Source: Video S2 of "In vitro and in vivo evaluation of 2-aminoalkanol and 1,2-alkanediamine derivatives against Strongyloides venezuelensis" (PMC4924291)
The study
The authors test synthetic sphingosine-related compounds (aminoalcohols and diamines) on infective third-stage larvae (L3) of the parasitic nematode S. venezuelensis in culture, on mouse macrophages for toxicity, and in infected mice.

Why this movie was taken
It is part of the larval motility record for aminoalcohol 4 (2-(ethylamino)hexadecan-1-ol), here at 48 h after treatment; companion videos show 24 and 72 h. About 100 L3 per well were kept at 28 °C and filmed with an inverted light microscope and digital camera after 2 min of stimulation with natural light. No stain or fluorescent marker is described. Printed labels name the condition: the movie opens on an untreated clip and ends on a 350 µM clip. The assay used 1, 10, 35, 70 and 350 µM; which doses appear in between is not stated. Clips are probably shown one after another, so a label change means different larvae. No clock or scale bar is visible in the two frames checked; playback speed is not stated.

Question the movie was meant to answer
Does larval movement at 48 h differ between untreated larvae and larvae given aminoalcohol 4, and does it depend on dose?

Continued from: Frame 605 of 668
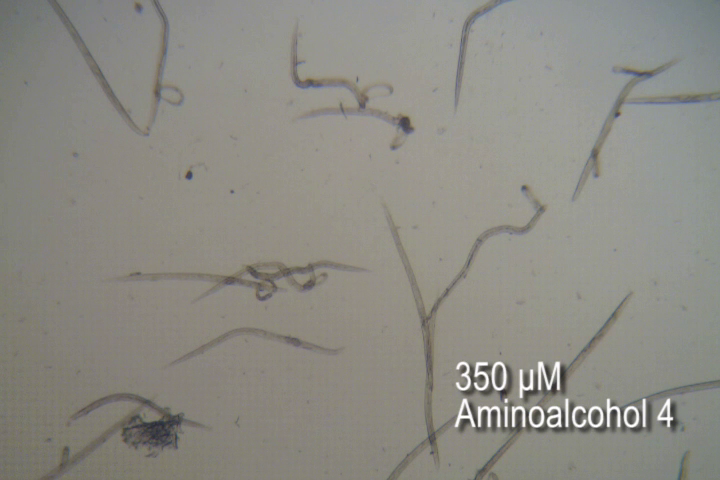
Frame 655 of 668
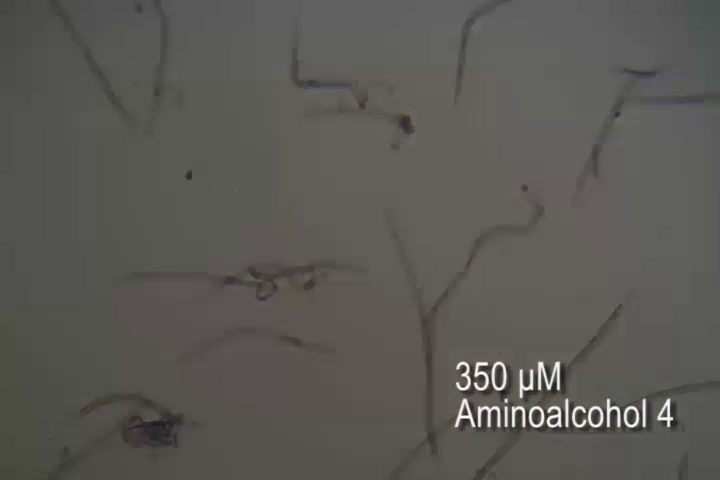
The larvae at 350 µM stay completely still to the end of the clip: the angular bodies, the shallowly bent larva below the tangle and the tubular side loops all keep their shapes. No tip flexes and no bend shifts. The tangle here also appears in the companion 24 h film of this dose, turned by a quarter circle but with the same loops and crossings. Larvae that hold one complex posture for a day are almost certainly dead, and deep quiescence becomes hard to sustain. The loops and tips that seem to vanish at the end are lost to the closing fade, not to tissue breakdown.

Across the clips, untreated larvae reverse bends repeatedly, many in 80 µM edelfosine still do so, 35 and 70 µM aminoalcohol 4 leave only a minority active, and 350 µM leaves none visibly moving in bodies that look damaged. That supports a dose effect at 48 h, with somewhat less movement at 70 than at 35 µM in these two fields. Membrane disruption remains a plausible cause, but it is untested here, and single fields cannot give the fraction affected.

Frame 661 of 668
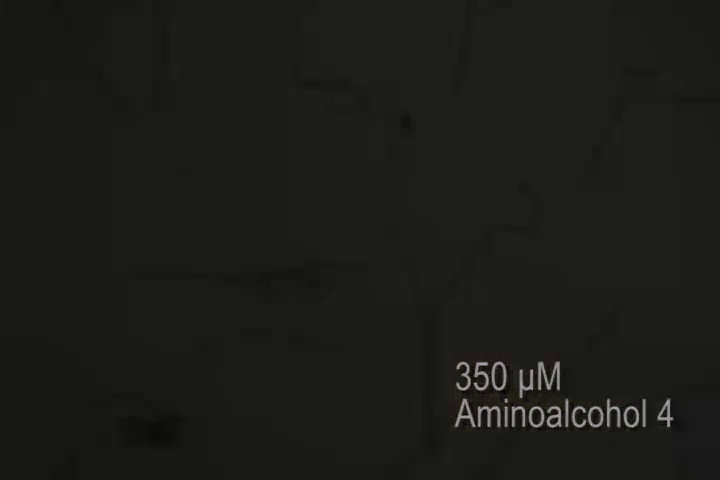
The 350 µM larvae show no movement as the clip fades out: the zigzag larva near the centre keeps the same corners for as long as it can be traced, and the straight bodies around it stay in place. Their thinning outlines and lost tips come from the fade, not from dissolving tissue, so these last moments in themselves add almost nothing to the case for death.

The damage itself could have arisen in two ways. Aminoalcohol 4 may have disrupted membranes and the body wall directly, or larvae that died earlier may have lost pressure and softened afterwards. The companion 24 h film already shows bent, motionless bodies with tubular loops at this dose, so both steps fall within the first day, but their order stays unknown. Edelfosine is a useful contrast: at 80 µM many larvae still reversed their bends, while at 70 µM aminoalcohol 4 few moved. That hints at a stronger effect of aminoalcohol 4 at similar concentration, but only counts across wells could establish it.

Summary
*Strongyloides* L3 swim by contracting body-wall muscle on alternate sides against pressurised body fluid in an elastic cuticle, so movement reports jointly on nerve, muscle, energy supply and body integrity. The movie joins separate populations at 48 h, so it shows endpoints rather than drug onset.

Untreated larvae repeatedly reversed and propagated bends (frames 55 to about 165). In 80 µM edelfosine, many still reversed bends, while a few straight or bent bodies held their shape (171 to about 265). In 35 µM aminoalcohol 4 most larvae lay straight and still, but one straight larva began undulating, its neighbour flexed and a few curled larvae slowly reshaped (271 to about 400). At 70 µM about four larvae moved: a coiled larva rewound slowly, then abruptly rolled, and a free larva straightened without forming a new bend (405 to about 525). At 350 µM none moved, and angular bodies with side loops suggested structural damage (529 to 661). Membrane disruption is plausible but untested here.

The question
Movement clearly differs between untreated larvae and those given aminoalcohol 4. The area changed over ten frames, relative to body area, was 1.36 untreated, 0.85 in edelfosine, 0.13 at 35 µM, 0.07 at 70 µM and zero at 350 µM. This supports dose dependence: a large loss by 35 µM, a smaller one at 70, and complete stillness with damage at 350. One field per dose cannot establish the 35–70 step, but the companion films order these doses the same way at 24 h (0.85, 0.30) and 72 h (0.03, zero), so the loss also appears to deepen with time. I saw no 1 or 10 µM clip. The untreated and edelfosine clips are reused in the 48 h film of aminoalcohol 6, so they are shared controls. Unknown playback speed, single fields and no viability stain prevent an estimate of potency, and at 35 and 70 µM leave death, paralysis and quiescence unresolved.

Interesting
1. Treated larvae may retain intermittent drive. A straight 35 µM larva began undulating, apparently from its darker, probably tail half (271–347), and a 70 µM coil rolled abruptly after a long pause (511–519). This could mean suppressed initiation with usable muscle. Confidence is moderate for bursts, low for wave direction. Long recordings at known frame rate, touch or heat stimulation and drug washout would test it.

2. The 350 µM larvae were probably dead within the first day. A tangle here (529–655) has the same loops in the 24 h film, and the zigzag pair recurs with the same corners at 72 h. Tubular side loops could be extruded tissue or lifted cuticle, implying a breached body wall. Confidence is high for fixed posture, low for loop identity. Electron microscopy, membrane-impermeant dyes and filming in the first hours would show whether breach precedes paralysis.

3. Tight coils persist beside straight bodies at 35 and 70 µM (389, 497), perhaps reflecting sustained contraction in some larvae and lost drive in others. Confidence is low, since an untreated ring also persisted and only rolled over. Blinded posture scoring, calcium imaging in a transformable *Strongyloides* and muscle-relaxing drugs could distinguish these.

